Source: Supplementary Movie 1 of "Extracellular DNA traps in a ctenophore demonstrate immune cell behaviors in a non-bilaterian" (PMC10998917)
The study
The authors mechanically dissociate whole small adults of the comb jelly Mnemiopsis leidyi into single cells, keep them in filtered seawater with 1% penicillin/streptomycin, and examine whether any cell types behave like immune cells. Other experiments expose cells to microbes or drugs; no such stimulus is stated for this movie.

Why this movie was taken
It is part of the basic description of the isolated cells in vitro. It is a single-panel differential interference contrast (DIC) time-lapse in grey, with no fluorescent marker; relief shading is optical contrast, not a label. The caption says an amoebocyte-like granular cell (arrowhead) and a stellate cell (arrow) are visible, but neither pointer is seen in the first or last frame, so which granular cell is meant is unsure. Other objects are not identified. There are 41 frames; the printed clock runs from 0 to 09:53.532 (read as min:s), about 15 s apart if evenly spaced. Scale bar 20 µm. Black strips at the edges are not part of the sample.

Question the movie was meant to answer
What shapes do the isolated cells have, and does any cell change its shape or position over the recording?

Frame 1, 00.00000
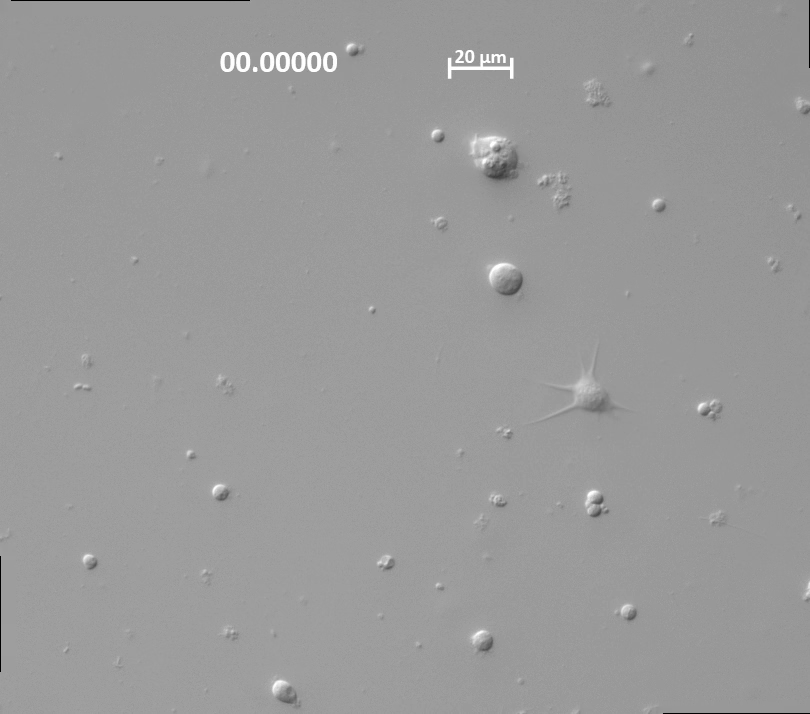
These are cells of the comb jelly *Mnemiopsis*, freed from the body and now surviving alone in seawater. In the animal, epithelia enclose a gelatinous mesoglea that houses muscle fibres, neurons and wandering mesenchymal cells. Dissociation strips away those neighbours and that matrix, so any shape a cell holds now depends on its own cytoskeleton and its grip on the substrate. In other animals, amoebocytes crawl by pushing out actin-rich protrusions and often engulf particles. The movie asks whether any of these cells does something comparable without a stated stimulus.

At the start, the cells already differ. The stellate cell has a grainy body about 10 µm across and sends out several tapering processes, the longest nearly 20 µm; they are probably anchored at their tips and stiffened by actin or microtubules, though DIC cannot show which. A larger cell, about 14 µm, is packed with coarse granules or vacuoles and has a thin, ragged margin on one side, making it a good candidate for the amoebocyte-like cell. Between them, a smooth, round cell of about 10 µm shows no obvious extensions, so it is probably unspread. The smaller spheres and clumps could be small cells, fragments or released granules. One frame cannot tell which cells are motile.

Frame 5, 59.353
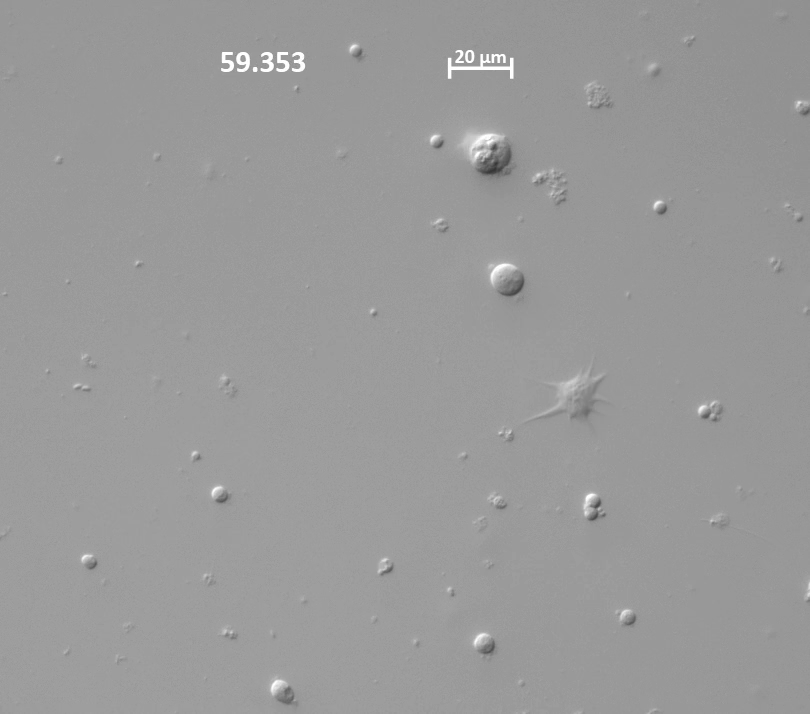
The stellate cell is actively remodelling without any stated stimulus. Within a minute its compact body flattens and widens, thin webs fill the bases of its processes, and several short spikes appear around the edge. The body shifts about 4 µm toward its longest process, whose tip extends until it nearly reaches a small clump, while the process on the opposite side shortens. Neighbouring cells barely move, so drift cannot explain this. Actin assembly probably drives the new spikes and webs, with myosin pulling the body toward adhesions at the leading tip. This revises my earlier picture of stiff, anchored arms: they are quickly rebuilt. Whether the tip touches or senses the clump is unclear.

The granular cell does the reverse. Its ragged margin curls back and merges with the body, leaving a rounder cell with a faint haze on that side. This could be a retracting lamella or a ruffle folding up out of focus; the cell hardly travels. The smooth round cell stays unspread.

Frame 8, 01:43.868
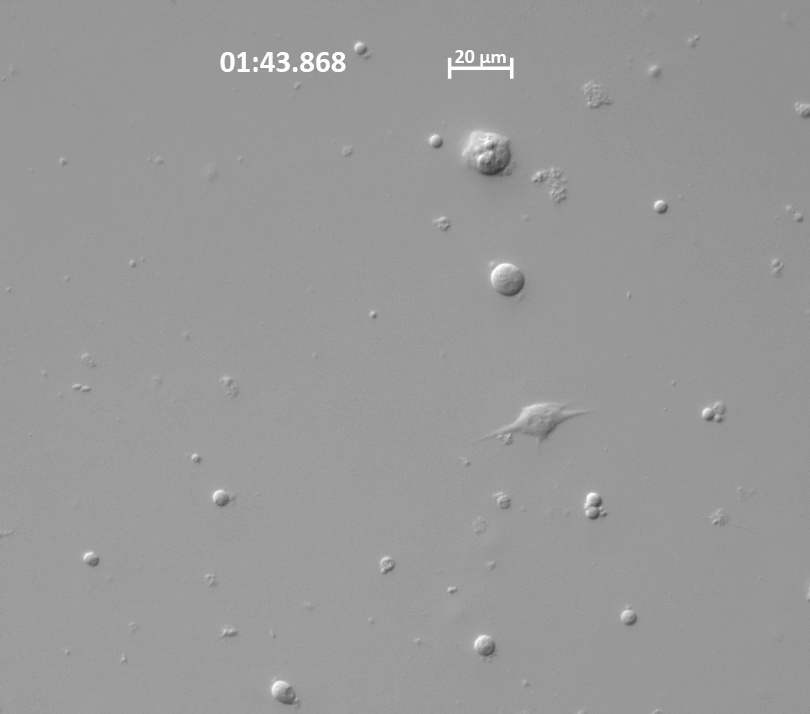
The stellate cell is now crawling, not just reshaping: its body travels about 15 µm in 45 s toward its longest process. The motion is uneven. At first the leading tip stays put while webs join the spikes into a flat, angular sheet and the body closes in. In the last 15 s the tip shoots more than 10 µm past the small clump, the body moves about 9 µm, and most side spikes disappear, leaving a spindle with one leading and one trailing process. The stationary tip probably served as an adhesion against which actomyosin pulled; rear release would explain the late jump. The process now runs beside the clump, which hardly shifts, so neither capture nor engulfment is shown.

The granular cell pushes a broader, lumpy margin back out on the side where it had withdrawn, while its body stays put. This favours repeated ruffling over lasting retraction. The smooth round cell remains unspread, so motility is specific to certain cells.

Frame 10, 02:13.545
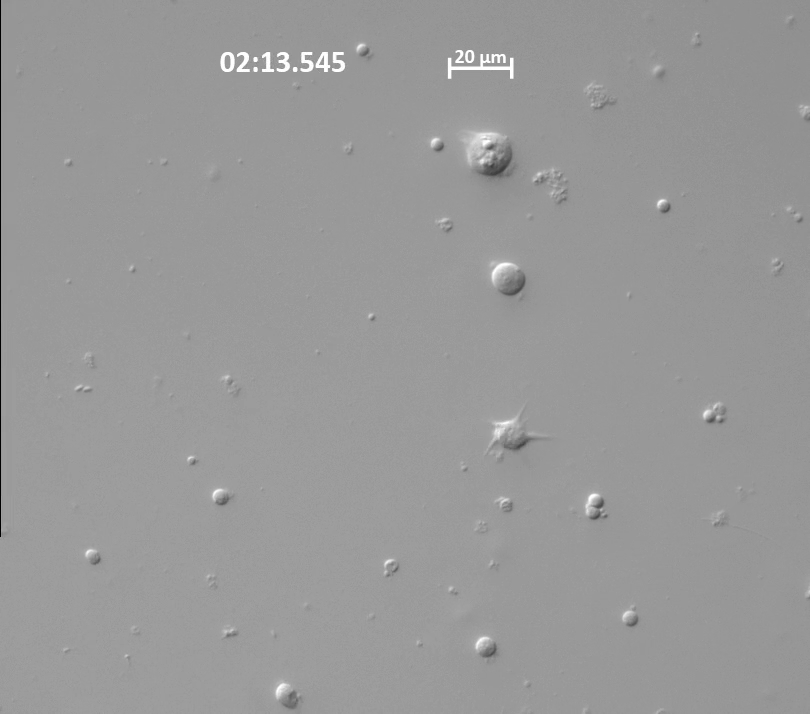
The stellate cell completes a step of movement and then loses its front-rear polarity. In the first 15 s, the leading tip stays almost fixed while the trailing tip snaps forward by nearly 20 µm, its process collapsing to a short spike, and the body jumps about 10 µm forward. This supports the earlier idea of an anchored front and rear release, with myosin contraction or stored tension probably driving the rapid recoil. In the next 15 s the body stops. The leading process shortens slightly, while slender spikes grow on other sides, including one about 8 µm long pointing roughly back along its path. The cell may be probing for a new direction.

The body now lies against the small clump, which has shifted about 5 µm along the cell's path, more than its neighbours. Pushing or adhesion is likely, but the clump remains outside, so engulfment is not shown.

The granular cell's lumpy margin thins into a pointed veil beside a rounder body, consistent with continued ruffling without travel. The smooth round cell is unchanged.

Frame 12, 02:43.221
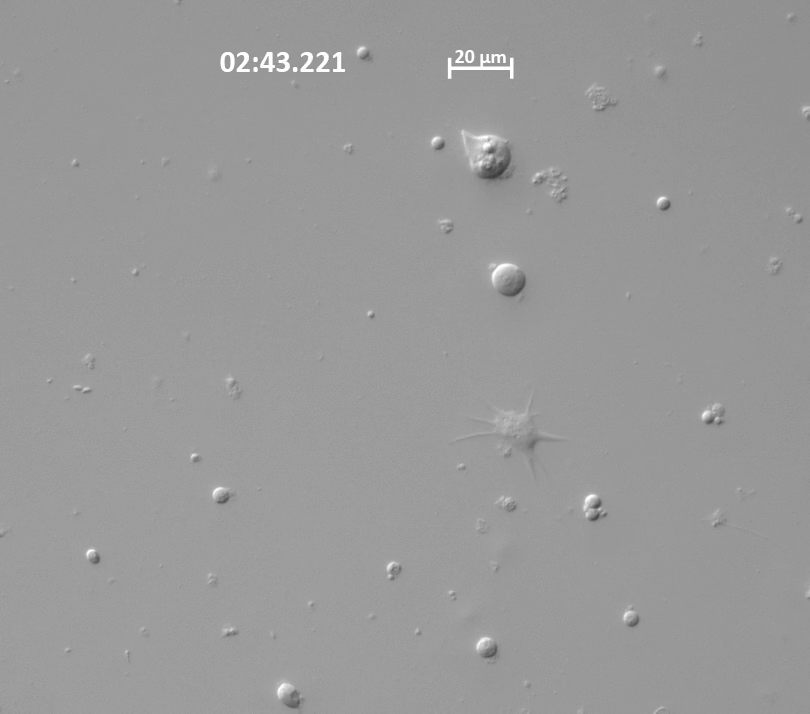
The stellate cell stops travelling and spreads out radially, so the spikes of the last note become a full set of arms. In the first 15 s, two long arms shoot out on the side it had been heading toward, the arm pointing back along its path lengthens slightly, one appears on a side that had none, and the body begins to flatten. In the next 15 s one of the front-side arms reaches about 14 µm while the rear-side arm holds at about 10 µm, giving a span of nearly 40 µm. The body moves only about 1 µm, as expected if opposing arms balance one another's pull; the strongest extension ahead therefore does not yet carry the cell forward. Its relief fades while neighbours stay sharp, so it is probably thinning onto the substrate as actin drives the edges out. The clump shifts about 3 µm and sits at the body's edge between arms; contact is likely, but uptake is not shown.

The granular cell draws its lumpy margin into a crisp triangular veil with a rib-like edge. It may be tensioned between an adhesion at the tip and a body that does not travel. The smooth round cell still does not spread.

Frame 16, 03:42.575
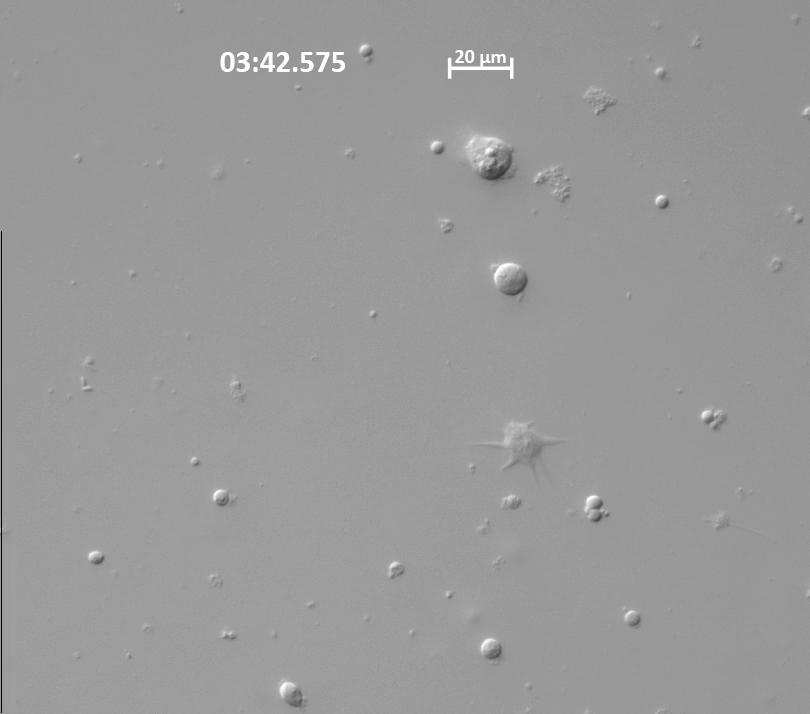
The stellate cell shifts from spreading back to contracting. Until about 03:12 it stretches its long arm, on the side it had earlier been heading toward, to over 20 µm, but the arms facing the smooth round cell have already shrunk to short spikes and the opposite arm has shortened. Over the next 30 s the long arm shortens to about 12-14 µm, and the body draws together and regains relief. The two thin arms on the side away from the round cell persist, a stouter spike joins them, and the opposite arm grows out again. The body ends about 5 µm away from the round cell and from the long arm, partly back along its former path, so the longest arm has not won the pull. Weakened adhesion on that arm's side would unbalance the arms, letting actomyosin drag the body across while actin builds new ones. The clump at its edge can no longer be told apart from the body; it may lie beneath or against it, so uptake remains unproven.

The granular cell's veil has drawn in by about 03:12 and a lumpy margin replaces it by the end, so any adhesion at its tip was brief. This cell keeps ruffling without travelling, and the smooth round cell stays unspread.

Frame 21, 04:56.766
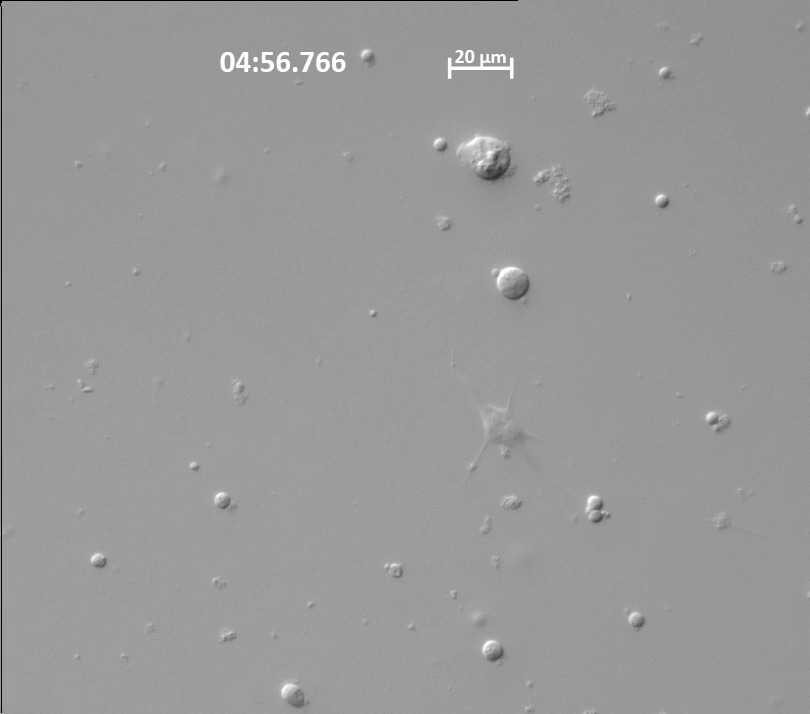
The stellate cell repeats its cycle of collapse, step and respreading, but in a new direction. By 03:57 it has withdrawn most of its arms, including the long one. By 04:12 it is polarised again, with a slender process extending obliquely toward the round cell's side and trailing fibres behind. The body advances mostly between 03:57 and 04:27, ending about 10 µm from its start, then nearly stops as fresh arms grow. By 04:56 it is a thin, angular star, with concave edges between arms suggesting membrane under tension between adhesions. Actin-driven probing probably selects the new front, with myosin pulling the body after it. Reversing direction suggests searching rather than persistent migration.

A clump reappears beside the body as it moves off. If it is the one lost from view earlier, it was hidden rather than engulfed. One arm tip reaches another particle at 04:41 and by 04:56 has grown about 6 µm past it; the particle has hardly moved, so the arm is not stopped or captured by the contact.

The granular cell's margin forms a pointed veil, then a broad lobe, again without travel. The smooth round cell does not spread, but what was a low bump on its rim now stands out as a bead of about 2.5 µm, perhaps a bleb or an attached granule.

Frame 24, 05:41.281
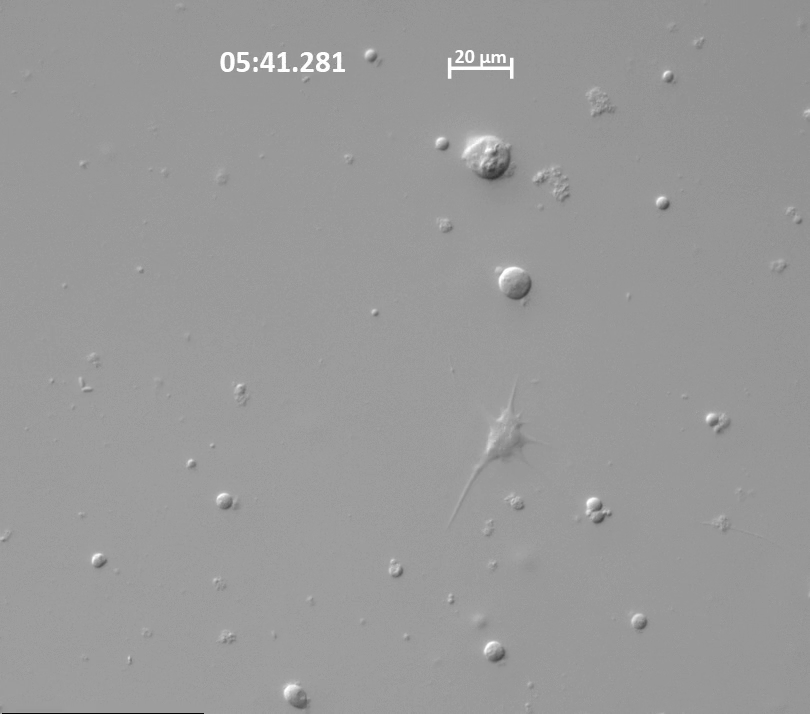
The stellate cell breaks its radial symmetry again, building one dominant arm on the side away from the round cell, so its direction has reversed once more. That arm's tip advances steadily, about 5 µm every 15 s, past the particle it had reached, until the arm is over 20 µm long and needle-thin. Meanwhile the body barely moves. Only in the last 15 s does it shift about 3 µm toward the new arm, narrow into a spindle and regain relief, as the side arms shorten and the opposite arm's tip stays put. Actin, perhaps with microtubules, probably extends the arm first; adhesion near its tip could then let myosin pull the body. The faint arm obliquely opposite has vanished, consistent with release of a competing anchor.

The particle and the clump beside the body are no longer distinguishable; they may be hidden, displaced or taken up.

The granular cell draws its broad lobe into a compact, crisp-edged margin without travelling. The smooth round cell remains unspread.

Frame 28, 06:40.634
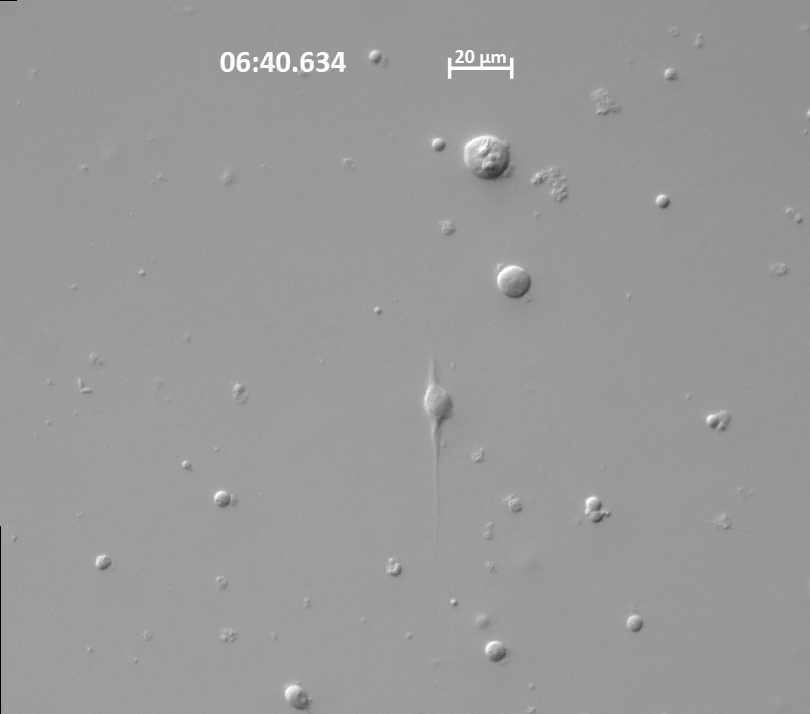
The stellate cell migrates again, but the long arm does not become its front, as I had expected; it ends up as the tail. By 05:56 that arm has grown about 10 µm more, while fresh spikes appear on other sides. The body then moves sideways and toward the round cell's side, roughly 8-10 µm in each of the next three 15 s steps, led by a new process that thickens. The old arm pivots about its nearly fixed tip and stretches to about 40 µm, so its tip is probably a firm adhesion and its shaft a tether. Arm length alone therefore does not set direction; the new front probably gained stronger actin assembly and grip, while myosin pulled in the side arms, leaving a compact spindle.

A clump emerges behind the departing body on thin trailing fibres, is drawn about 7 µm after the cell, and is then left free. A smaller particle, probably the one lost beside the arm, is towed about 10 µm in the last 15 s and comes to rest next to the tail. Both evidently stuck to the cell's underside or fibres, and neither appears engulfed.

The granular cell smooths its margin into a rounder rim without travelling; the smooth round cell stays unspread.

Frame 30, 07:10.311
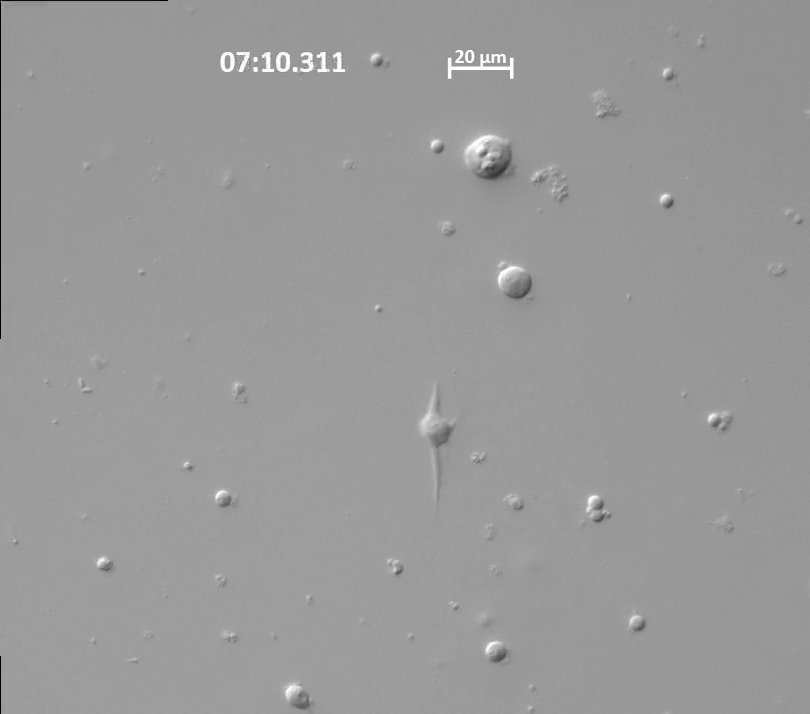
The stellate cell loses a tug-of-war between its two ends and reverses. In the first 15 s its front still wins: the leading process gains about 6 µm while the body holds nearly still. The tail thins and its visible end lies roughly 10 µm nearer the body, yet a faint strand about 5 µm long stays on the substrate where its tip was anchored. The tip's adhesion therefore probably held, as I suggested, while the stretched tail parted or thinned out of sight behind it. In the next 15 s the leading tip slides back about 13 µm, and the body is carried about 8 µm toward the tail, whose visible end now stays almost put. The front adhesion has probably slipped, letting stored tension and myosin in the thickened tail pull the body back; the remaining shaft must still grip further along its length. The body is now broader and more angular, with a short spike on its flank, as in earlier pauses, so the cell may be reopening its choice of direction.

The granular cell keeps a rounded, thin rim around its coarse inclusions without travelling, and the smooth round cell remains unspread.

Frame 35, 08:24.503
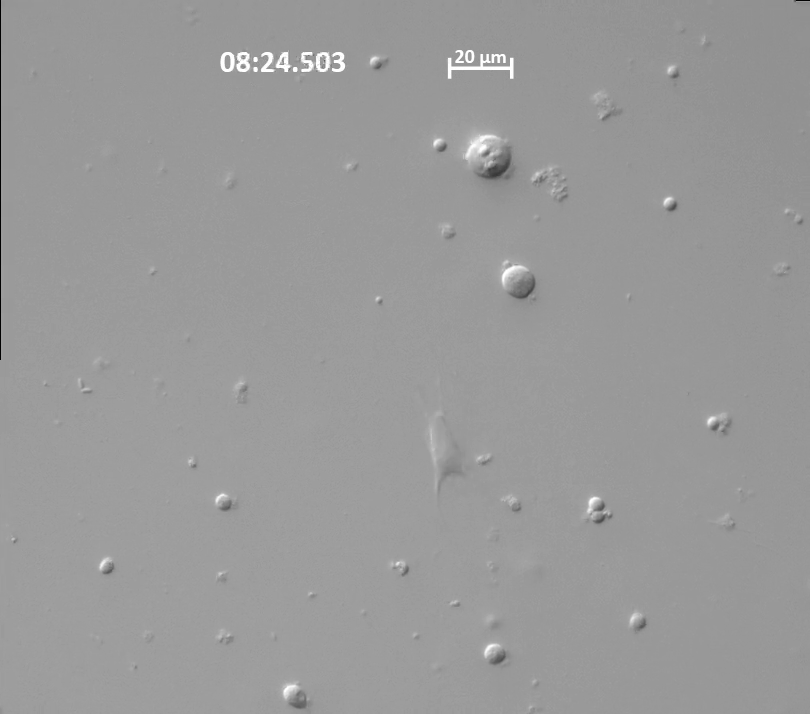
The stellate cell finishes its reversal with a short step, then spends its effort on spreading. By 07:40 its body has moved about 5 µm further toward the old tail and the flank spikes have merged into a smoother outline, so they did not set a new direction. The body then nearly stops and flattens into an angular sheet about 20 µm long, with a corner pushing out on the side facing a nearby clump. Its relief fades while neighbours stay crisp, so it is probably thinning as actin-driven edges grip the substrate.

The former leading process persists until about 08:10, then thins to faint, splayed fibres within 15 s as the body's edge draws clear of them. They resemble retraction fibres, the membrane threads migrating cells leave in their wake (PMC9786993). The opposite process shortens by only a few micrometres and stays joined to the sheet, consistent with a continuing hold there. The clump is not contacted.

The granular cell is quieter than before but not still: at 07:54 its margin throws out a small hooked lip on its ruffling side, which flattens back within about 15 s. Its membrane therefore remains able to protrude, while the smooth round cell stays unspread.

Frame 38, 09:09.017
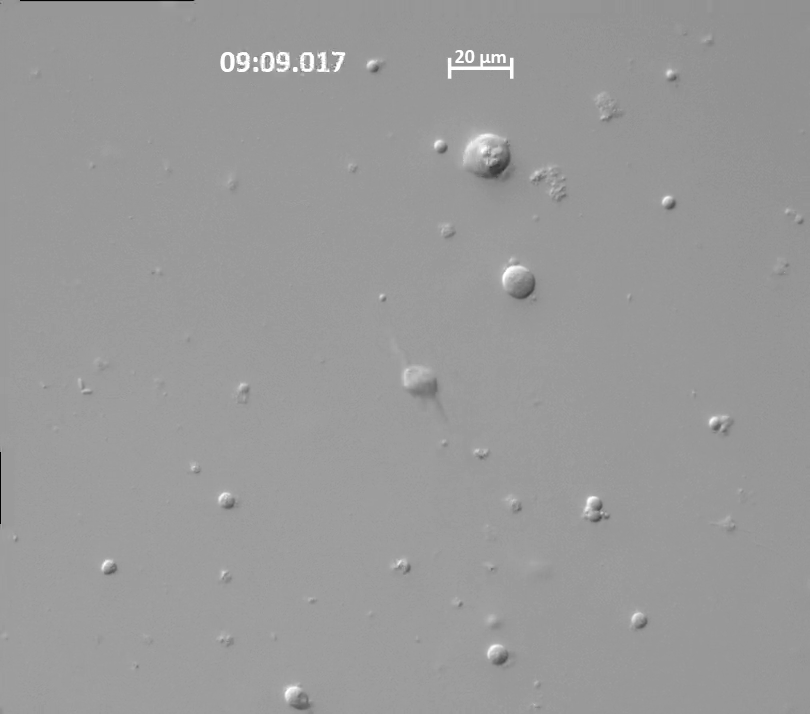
The stellate cell ends its spread by rounding up and lurching back toward the round cell's side, its fourth or fifth change of direction. For the first 15 s its body only draws in. It then advances about 8 µm, its rear edge bowing inward between two trailing strands anchored at the old corners. In the last 15 s it jumps about 13 µm, becoming a compact body about 11 µm across with thin processes fore and aft. Such acceleration suggests myosin contraction building tension until rear adhesions gave way. The cell crosses the faint fibres I read as abandoned, but its new front process points away from their line, so whether they still gripped and helped pull is unclear.

A small particle now lies exposed where the body had been, close to where one was left beside the tail at 06:40. It was probably hidden beneath the cell rather than newly shed. The nearby clump remains free.

The granular cell resumes remodelling: its margin roughens, then swells into a broad, smooth lobe as its inclusions gather toward the other side, without travel. The smooth round cell stays unspread, though the bead on its rim shifts about 3 µm along the edge in the first 15 s, as a loosely held granule or bleb could.

